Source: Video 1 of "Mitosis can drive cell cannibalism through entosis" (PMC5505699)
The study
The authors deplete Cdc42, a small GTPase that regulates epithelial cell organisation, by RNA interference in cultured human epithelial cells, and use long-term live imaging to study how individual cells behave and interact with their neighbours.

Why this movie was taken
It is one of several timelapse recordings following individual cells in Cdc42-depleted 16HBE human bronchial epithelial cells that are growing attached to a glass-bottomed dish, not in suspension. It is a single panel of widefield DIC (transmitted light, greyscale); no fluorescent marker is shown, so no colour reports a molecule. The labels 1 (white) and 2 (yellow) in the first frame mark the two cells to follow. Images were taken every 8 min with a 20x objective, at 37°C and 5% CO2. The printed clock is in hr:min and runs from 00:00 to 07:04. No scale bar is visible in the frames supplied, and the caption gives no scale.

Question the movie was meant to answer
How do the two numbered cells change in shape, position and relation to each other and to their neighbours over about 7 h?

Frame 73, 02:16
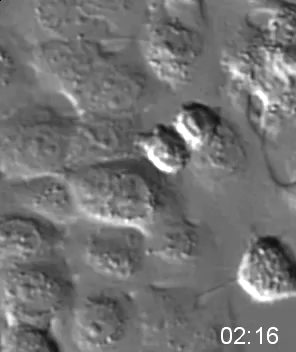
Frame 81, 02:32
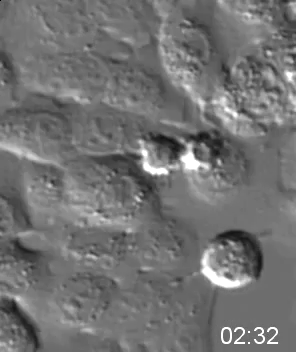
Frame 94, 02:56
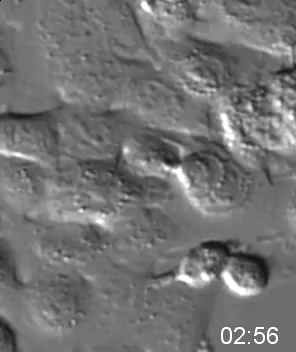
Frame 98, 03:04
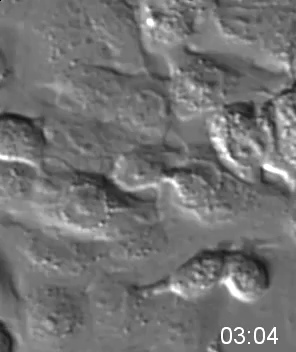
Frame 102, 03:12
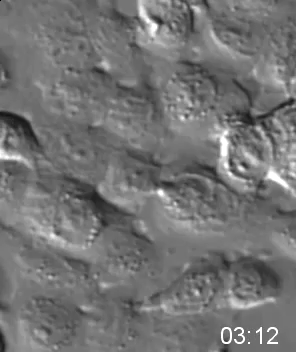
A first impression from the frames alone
Sisters of one division take opposite fates: one apparently enters cell 2, the other respreads outside. Seen: both daughters are round, steep-edged and ragged at 02:16–02:32. By 02:48 the one touching cell 2 lies within a common smooth outline with cell 2, while its sister is angular and flattens to a polygonal cell by 03:28. Established: mitotic cells are rounder and stiffer than flat neighbours, and Cdc42 loss has been linked to mitotic entosis. Inference: because the sisters share the same depletion and birth time, depletion and mitotic rounding alone do not explain the difference. Contact with the host, or unequal inheritance of cortex or adhesion, must also matter.

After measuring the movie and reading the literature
One sister cell swallowed, the other flattens out
After a rounded, Cdc42-depleted cell divides, the daughter lying on a flat neighbour ends up inside it while her sister flattens outside, which is one of the outcomes the authors already draw and describe.

What could not be tested comes first. There is no untreated-control movie, no molecular label in this movie and no unselected set of divisions, so the cause of the sisters' different fates is open. My ring measure also failed to show entry inside the stated window: it stays within its null from 03:04 to 05:12, and it responds to any steep round edge.

The event itself is real, for one division of one marked cell. Cell 1 cleaves at 02:16 into two steep daughters, one lying on cell 2. By 02:48 that daughter shares an outline with cell 2, joined by a bright neck to her sister, who turns angular and then flat. Contrast falls from 67 to 14 in the sister and 69 to 27 in the near daughter by frame 111 (field median 17), over 10 independent time points. By eye, a closed ring appears at the neck position at 04:24-04:40 and is strong by frame 187. Entry of that daughter is therefore very likely, though inferred from continuity.

In five other movies, three show one daughter in and one out: MCF7 with labelled nuclei, a confocal stack of one moment, and Rap1-inhibited cells as outlined by the authors. Two show both in. These are chosen examples, so they give no rate.

On the interpretation, shared depletion and mitosis indeed do not say which sister enters. Position on the host fits 3 of 3 live split events, and in Video 2 the mother is already within the host outline at metaphase before both daughters stay inside. The second division in this field, by bare space, gives two flat sisters. Against it, Video 3's farther sister also enters, hosts were labelled because they became hosts, and suspended cells laid on a monolayer rarely enter, so contact alone is not enough. Chance respreading or unequal inheritance could do as well. 'Must' should be 'may'.

The paper already has the finding. Figure 2a is this movie with one daughter drawn inside and one outside; Figure 5e shows the same split; the text lists one or both daughters entering the same or different hosts. A review repeats it. What remains is a question, not a result: what picks the sister. It needs unselected divisions scored for host contact, with membrane and chromosome labels, since aneuploid offspring are reported to be removed by entosis (review). As a discovery it scores low.

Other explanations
1. Chance, or unequal respreading (the sister reattaches first): sister is angular at 02:24-02:48, compatible; not excluded, about 30% as main cause.
2. Unequal inheritance of cortex, adhesion, midbody or chromosomes: no marker; similar contrast of the two daughters at frames 73 and 81 does not test it. About 15%. A review reports entosis of aneuploid mitotic offspring, so it is plausible.
3. Near daughter only overlaps cell 2 and the later ring is something else: the ring score gives no support through 98-166; against it, spatial continuity, a cell-sized content and the authors' annotation. About 7% (this rival concerns the event, not its cause).
4. Display artefact: repeated frames and field shifts are real but cannot give sisters opposite fates. Rejected.
The first reader's 'must' is too strong: shared depletion and birth time do not imply shared rounding or attachment after cleavage.

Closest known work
PMC5505699 (opened; the source): same event in the same movie, annotated. Left over: no count or cause for which sister enters.
PMC10907354 (opened; review): repeats that one or both daughters may invade one or different hosts.
PMC11059358 (opened; review): mitotic entosis, and Liang et al. 2021 on p53-dependent entosis of aneuploid mitotic offspring, a possible cause of sister differences; the Liang paper was not found by search and not opened.
PMC9816111 (opened): Pals1-mutant mouse cortex, entosis-like process with daughter-cell engulfment and off-centre midbodies; different tissue, no host-contact test.

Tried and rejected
Field registration gave implausible jumps (-148 px between frames 60 and 73), not used for tracking. Ring detector: above null maximum only at 187 and 204 among post-entry frames tested; it also scores 10.2-11.7 on the still-exposed daughter at frames 73-81, so it responds to any steep round edge and is not specific for entry. Local contrast cannot separate entry from flattening. Position rule: contradicted by Video 3's farther sister; contact as a sufficient cause: contradicted by Figure 5h-i. Six literature searches gave no count of sister fate.

